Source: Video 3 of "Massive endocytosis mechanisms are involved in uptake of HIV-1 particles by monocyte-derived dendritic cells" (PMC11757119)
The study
The authors take monocytes from the blood of HIV-negative donors, turn them into dendritic cells in culture, mature them with LPS, give them HIV-1 virus-like particles and use confocal microscopy to study how the cells handle the particles.

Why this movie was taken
It is part of the live imaging of a membrane lipid during contact with the particles. Cells were stained with a fluorescent cholesterol analogue (cholesterol-PEG-Abberior STAR RED, shown in magenta/purple), then given virus-like particles carrying Gag-eGFP (green), and plated on poly-L-lysine-coated dishes. No inhibitor is mentioned for this movie. Single panel with both channels overlaid; spinning disk confocal, 37°C, 5% CO2. Imaging began immediately after the particle pulse, one frame every 5 min, with a clock printed from 0 to 95 min. Scale bar 5 µm. Whether each frame is one plane or a projection is not stated.

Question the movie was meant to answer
Where are the cholesterol probe and the virus-like particles in or on the cell over time, and how do their distributions relate to each other?

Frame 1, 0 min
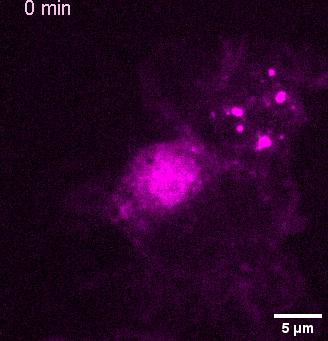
A mature dendritic cell carries HIV-1 without necessarily being infected by it. From other work, LPS maturation raises the lectin Siglec-1, which binds gangliosides in the viral envelope. The cell then gathers captured particles into a membrane-bound, often surface-connected compartment, from which they can be passed to T cells. The virus-like particles bud through Gag assembly, so Gag-eGFP marks the particles themselves. The PEG-cholesterol probe inserts into the plasma membrane and can follow it into endosomes, so the experiment asks whether cholesterol-bearing membrane gathers where particles do.

At the start, the cell already holds the probe in two unequal pools. One is a broad, diffuse concentration about 8 µm across in the cell body, perhaps packed internal membranes, though surface membrane above and below a thick cell body would add to it. The other is a group of intense spots, the largest about 1.5–2 µm, several micrometres from the body. These are probably endosomes in a thin extension, but probe aggregates or part of a neighbouring cell are possible. Faint streaks and sheets around the body suggest veils and dendrites spreading on the polylysine. No Gag-eGFP is distinguishable, so this probe pattern cannot yet be tied to captured particles; particles may be absent here, out of focus or too dim.

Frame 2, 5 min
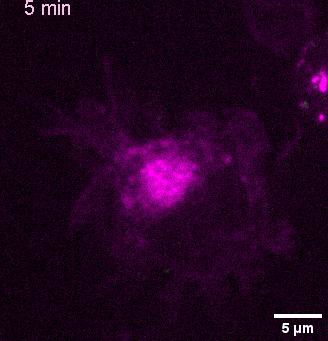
The cell is remodelling its surface while its main cholesterol-probe pool stays put. Thin processes and faint veils now radiate from the body in new positions, including broad rounded lobes on the side where the bright spots lay. Actin-driven ruffling and spreading probably account for this, as mature dendritic cells are known for mobile veils. The central pool looks more mottled, with small puncta around it. That favours packed vesicles or tubules over surface membrane alone, though a focus shift could sharpen it.

The intense spots no longer occupy their earlier place. A similar, tighter group lies about 6 µm farther from the body, partly out of view. If these are the same spots, a shift without the body suggests they belong to a neighbouring cell, making my earlier idea of endosomes in this cell's extension less likely. Beside them is a faint spot with possible Gag-eGFP, too weak to call a captured particle; the central pool still shows none.

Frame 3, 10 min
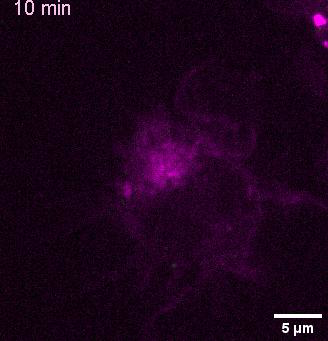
The cell keeps rebuilding its surface: the dendrites on one flank have withdrawn or left the focal plane, while thin curved veils and a long process now extend from the opposite side. Such turnover within 5 min fits actin-driven veil motility and shows no settled direction of spreading.

The central probe pool stays in place but is dimmer and less mottled, with one compact spot of about 1 µm standing out at its edge. Bleaching alone is unlikely, since the neighbouring spots remain intense. The pool has probably changed height or focus, so this is not evidence of cholesterol leaving it. The edge spot could be an endosome or a membrane fold.

The intense spots have moved roughly another 6 µm away, if they are the same ones, strengthening the case for a motile neighbour. A very faint possible Gag-eGFP spot lies among the veils opposite the new curved veil, about 1 µm from a similar one at 5 min. It could be a surface-bound particle; the central pool still shows none.

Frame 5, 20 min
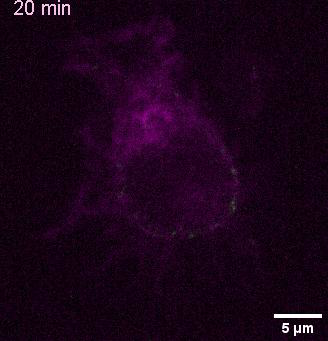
The dendritic cell now displays captured particles at its surface: a few faint Gag-eGFP puncta dot the thin probe-lined rim at 15 min, and they are brighter and more numerous at 20, mostly along the flank and the end away from the main cholesterol-probe pool. This fits particles held by a receptor such as Siglec-1 before gathering into a compartment, though just-internalised particles would look the same. A focal plane nearer the cell's middle probably helps reveal them, so they need not be new arrivals. The rim carries both labels, but the strongest probe signal has no clear Gag-eGFP.

The complete outline corrects my "central" pool: it sits to one side of a probe-poorer body about 12 µm across, probably nucleus plus surrounding cytoplasm. Its mottled, partly ring-like texture strengthens the case for packed endosomal or recycling membranes. A second, much fainter probe patch lies inside the body near the particle-bearing flank, so the pool is not the cell's only internal probe-bearing membrane.

The cell also extends a broad, branched protrusion beyond the pool. The pool has shifted about 3.5 µm that way and the rim about 2 µm, suggesting early polarisation, although drift is possible. The intense spots have left the field, again consistent with a separate cell or debris.

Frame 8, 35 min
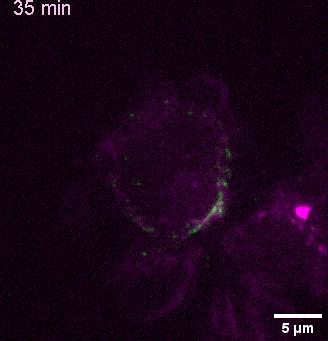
The dendritic cell is gathering particles onto one flank. Scattered Gag-eGFP puncta became a denser row by 25 min, a thin arc by 30, and a thick crescent about 5 µm long by 35, with looser puncta continuing along the same side. Stepwise growth in one place favours real clustering over a focus change alone. Gag-eGFP on this flank roughly triples from 25 to 35 min while the rest of the visible rim loses little. Actin-linked membrane flow may move bound particles together, but they must also come from membrane above or below this plane, or from further capture.

The cholesterol probe brightens together with Gag-eGFP: it is already more than twice the level of the remaining rim at the arc's brightest point at 30 min and covers much of the crescent by 35. Folded or stacked membrane forming a pocket would explain this, as would cholesterol enrichment or probe entering the particles' own envelopes; surface and shallow invagination cannot be separated here. A faint internal probe patch, 4–5 µm across and ring-like at 30 min, lies just inside the crescent and may be endosomal or Golgi membrane. The old probe pool shrank by 30 and is now absent from view, probably out of plane; nothing shows it feeding the crescent.

The broad protrusion has withdrawn, so my "early polarisation" was transient. A neighbour with intense probe spots now lies beside the crescent. Clustering began before that body appeared, although a curved veil of uncertain origin already lay about 6 µm away at 30 min.

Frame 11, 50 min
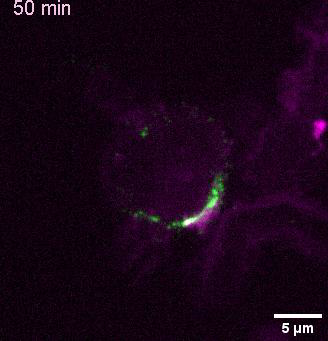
The dendritic cell is concentrating its particles into a polar cap, and cholesterol-probe membrane builds up there in step. The Gag-eGFP crescent brightens and lengthens to about 8 µm, while puncta still dotting the far flank at 40–45 min become sparse by 50. That loss is small: from 40 to 50 min the whole visible rim outside the cap gives up only about a tenth of what the cap gains. Most of the gain must therefore come from membrane outside this plane or from continued capture, although focus could contribute. In other work, actin remodelling drives Siglec-1 clustering and polarisation (PMC10065798), a likely mechanism here.

Probe and Gag-eGFP areas grow together from 40 to 50 min, with no delay that 5 min sampling can resolve; the probe patch simply thickens outward at 45. At 50 they overlap intensely in one segment, and somewhat more than half of the strong probe signal coincides with particles. The remainder lies mainly outside the band, whose arms have little probe. The particles may therefore sit partly beneath folded surface membrane, an early pocket; a protrusion's base or apposed neighbour membrane is also possible. Closure cannot be judged.

The cap persists as the neighbour's bright spots come and go, so it does not depend on their proximity.

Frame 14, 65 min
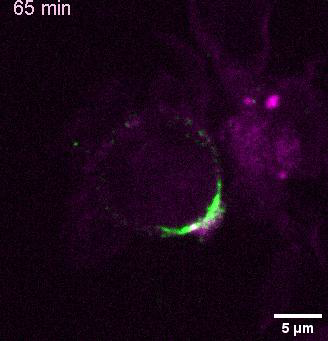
The dendritic cell is filling and compacting its polar cap rather than spreading it. The Gag-eGFP band is again about 8–9 µm long, but its separate puncta fuse into a near-continuous band, thickest beside the probe patch, while the trailing puncta at one end thin out. Cap Gag-eGFP still rises by at least 40% from 50 to 65 min, so particles are being added as well as packing closer than the microscope can resolve. Faint puncta persist along the opposite rim, so gathering is incomplete.

The cholesterol-probe patch holds its place without clearly growing. Gag-eGFP reaches outward into it, especially from 60 min, so that roughly four-fifths of the strong probe signal now coincides with particles, with some probe still outside. This fits particles filling a folded or pocket-like membrane region, though the arms of the band remain probe-poor and closure still cannot be judged.

The patch outlasts the processes that radiated from this pole at 50 min, and remains at 55 min when no neighbour is visible beside it. That weakens both alternatives I raised, a protrusion's base and apposed neighbour membrane. The neighbour's body returns by 65 min without obviously altering the cap.

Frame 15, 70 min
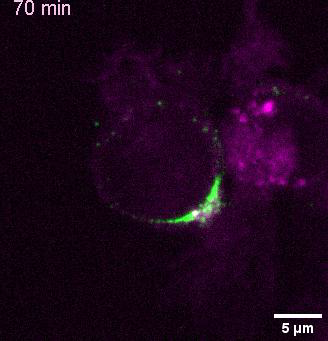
The dendritic cell's particle cap is developing two textures, suggesting that particles are entering folded membrane at its centre. The Gag-eGFP band keeps its length of about 8 µm and its smooth, tapering, probe-poor arms. The outer patch, however, is now granular: Gag-eGFP spots of roughly 0.5 µm sit among the cholesterol probe, where at 65 min part of the patch was probe alone. Particles have probably spread through ruffles or small pockets here, extending the intermixing begun at 60 min, though a small focus change could also resolve them better. One compact spot rich in both labels persists, so this overlap is stable. Whether any pocket is sealed remains unknown.

Faint puncta still line the rest of the rim, so gathering is incomplete, while new veils at the opposite side show the surface remains motile.

The neighbour shows more probe-bright spots, probably endosomes, mostly without Gag-eGFP, and only a few faint particle signals near its edge. Strong probe accumulation therefore does not by itself mark particles.

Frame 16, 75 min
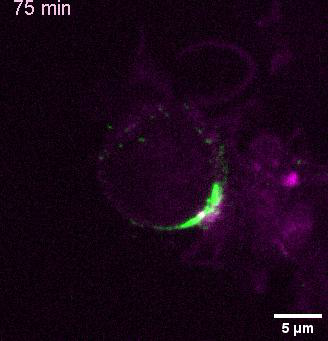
The dendritic cell is packing its particles into a slightly shorter, thicker cap, bordered on its outer side by cholesterol-probe membrane. The bright Gag-eGFP core shrinks from nearly 8 to about 6.5 µm, and one arm becomes a blunt block about 1 µm thick. Particles are probably crowding together, perhaps in a shallow fold or pocket, though a tilt or focus change could also thicken the arm. Total Gag-eGFP in the cap hardly changes, which favours rearrangement over addition in this interval.

The granular Gag-eGFP in the outer patch is largely gone, leaving smoother probe bordering the band. Much of the probe still overlaps the particles, but on average it now lies about 0.3 µm farther out. My 70 min idea that particles were spreading into ruffles there is therefore weakened: that texture was transient or depended on focus. The compact spot rich in both labels persists within the band, so it remains the most stable overlap. Closure is still unresolved.

Faint puncta still line the opposite rim, so gathering remains incomplete. A curved, particle-free veil now arches beyond that side, while the neighbour's main body has moved or left focus without dispersing the cap.

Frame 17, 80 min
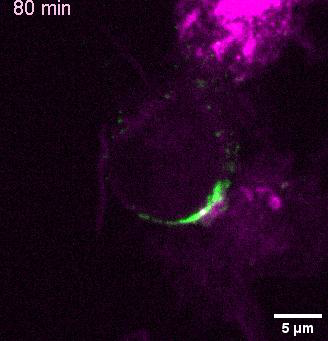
The dendritic cell holds its particle cap in place while a second, very probe-rich body appears at its opposite side. This mass, at least 10 µm across with lobes and separate spots, is probably another cell loaded with endosomal cholesterol probe. This cell's own probe pool returning to focus is possible, but the mass lies largely beyond the rim. The curved veil I assigned to this cell at 75 min arched just where it appeared, so it may instead have been the newcomer's leading edge.

Only faint Gag-eGFP puncta lie near the mass, again showing that abundant probe does not by itself mark particles. Within 5 min the cap has not turned toward it, though true contact cannot be confirmed.

The Gag-eGFP band stays about 6–7 µm long, but its blunt arm is now irregular and flares outward, so the block shape was not stable compaction. The compact dual-label spot persists, with probe still mainly outside; closure is still unresolved. Puncta remaining on the rim show gathering is incomplete.

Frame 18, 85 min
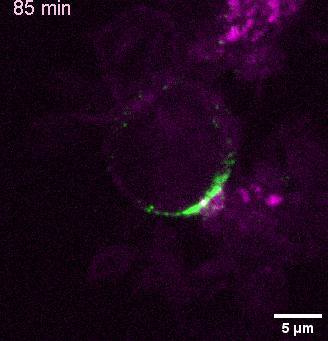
The dendritic cell keeps its particle cap, and particles at the cap's edge now lie more closely in line with it. The Gag-eGFP band remains about 6–7 µm long. Its flared arm again follows the rim and continues into brighter puncta less than 1 µm away. These may be joining the cap, but a small shift of the cell or focus could also align them. Puncta elsewhere on the rim show that gathering is still incomplete.

The outer cholesterol-probe patch now looks like a mesh or loop about 2 µm across, with faint Gag-eGFP at its edges. This fits folded membrane enclosing small spaces, although one view cannot show a sealed pocket. The compact dual-label spot persists where patch and band meet.

The probe-rich mass has largely withdrawn or left focus, resolving into separate spots, while this cell's rim stays in place. That strengthens the case for another cell carrying probe-filled endosomes. The cap's position is unaffected, while faint processes on the opposite side have rearranged.

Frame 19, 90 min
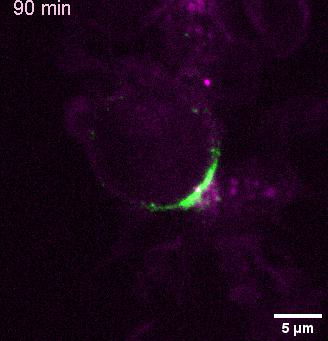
The dendritic cell is linking the particles at its cap's edges into a more continuous sheet along the rim. Its Gag-eGFP core stays about 6 µm long, but the ragged arm is now smooth and tapered, and the separate cluster beyond it almost touches the tip. This supports my 85 min idea that these particles are joining the cap. At the other end, a dotted row has become a thin, nearly continuous tail. Short-range sliding and packing of bound particles probably explain this, though a focus change could also smooth the band.

The outer cholesterol-probe patch has lost its loop, so that fold was transient or depended on focus. Probe remains outside the band, with a small Gag-eGFP spot at its outer edge, and the dual-label spot persists. Closure is still unresolved.

The rim and cap have shifted together by about 1.2 µm. Nearby neighbour spots moved in roughly the same direction, so drift or a shared movement is likelier than the cell pulling away. Sparse puncta elsewhere show gathering is incomplete.

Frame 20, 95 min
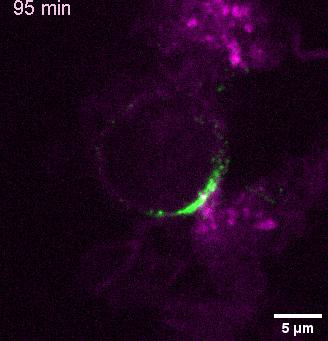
The dendritic cell ends the movie with its particle cap intact but still loose at the edges. The Gag-eGFP core remains about 5–6 µm long, while the smooth arm has become granular and grades into separate puncta along the rim. At the other end, the thin tail is interrupted again. The continuous sheet I described at 90 min was therefore transient or focus-dependent, although the puncta stay beside the cap.

The rim has moved about 1 µm, and the cap and compact dual-label spot move with it, so both probably belong to this cell. The neighbour's probe spots shift about 3 µm separately, and a faint row of Gag-eGFP puncta about 4 µm long now lies over it, so it probably carries some particles too. The outer cholesterol-probe patch now runs into that spot-rich body, so I was too quick at 65 min to discount neighbour membrane; some of the patch may be apposed membrane.

The probe-rich mass opposite is prominent again, with few particles nearby. The particles end polarised beside probe-rich membrane, and about a third of the band coincides with strong probe; whether they occupy a closed compartment remains unresolved.

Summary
Mature dendritic cells can capture HIV-1 without being infected, in other work through Siglec-1, and gather it into a membrane pocket that is often open to the surface (PMC4356592). Here Gag-eGFP marks the particles and the probe marks cholesterol-analogue-bearing membrane. At 0–10 min, the cell shows a diffuse probe pool and mobile veils, with no convincing particles. From 15–20 min, faint puncta dot the rim of a probe-poorer body about 12 µm across, with the pool to one side. From 25 to 50 min, particles concentrate into a crescent on one flank, about 5 µm long at 35 min and 8 µm at 50, and the probe brightens there in step from 30 min. Cap Gag-eGFP rises about sevenfold from 30 to 65–70 min, then levels off. The visible rim elsewhere loses far too little to supply this, so particles must also arrive from outside the plane or by further capture. Receptor clustering driven by actin (PMC10065798) probably helps gather them. From 65 to 95 min, the cap persists and its bright core shortens to about 5–6 µm, although its edges repeatedly fragment and rejoin. Veils and neighbours move without dispersing it. Faint puncta remain on the rim, so gathering is incomplete.

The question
Partly answered. The probe lies in a pool at one side of the cell early on (0–30 min), in a faint internal patch near the cap-forming flank (clearest at 25–40 min), weakly along the rim, and in a patch at the particle cap from 30 min. Particles start as scattered rim puncta (15–20 min) and gather into one peripheral cap (35–95 min). The two distributions overlap substantially but not fully. From 50 to 75 min, roughly 60–90% of the strong probe signal at the cap coincides with particles, falling to about 40–60% by 80–95 min. The excess probe lies on the band's outer side, and the band's arms are probe-poor. One compact spot carries both labels from 50 min to the end. Very probe-rich regions elsewhere contain few particles (80, 95 min). These fractions depend on display threshold and blur. The movie cannot show whether the cap is internal or surface-connected, or whether all the adjacent probe belongs to this cell, because neighbour membrane may contribute.

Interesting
First, the cap forms roughly opposite the main early probe pool but directly outside a fainter internal probe patch, 4–5 µm across. Particles may gather at a cortical site away from the main pool, yet a smaller endosomal or Golgi area could still lie behind them. I am moderately sure of the geometry, less of either structure's identity. Imaging full volumes with Rab11, Golgi and centrosome markers, with and without actin inhibitors, would test this.

Second, probe and particles accumulate together, with no delay visible at 5 min intervals. Clustered particles may fold or recruit membrane, join a cholesterol-rich region as it forms, or take up probe in their own envelopes. The probe-poor arms argue against uniform envelope labelling. A second, non-cholesterol membrane dye, cholesterol depletion and a membrane-impermeant quencher or surface antibody would separate folding, enrichment and closure. The band stays only about 0.8 µm thick, whereas in the companion side-view movie another cell's particles condense by about 28 min into one mass about 2.5–3 µm across. This cap may therefore be a shallow or earlier form, although the viewing angles differ.

Third, the cap persists on the side where a neighbour repeatedly appears, suggesting a possible transfer contact. Clustering began before that neighbour's spot-bearing body appeared, but a veil lay about 6 µm away at 30 min and contact out of plane could be missed, so I only weakly doubt that contact triggered it. Comparing isolated and paired cells, with separately labelled membranes, would test whether contact orients or stabilises the cap.

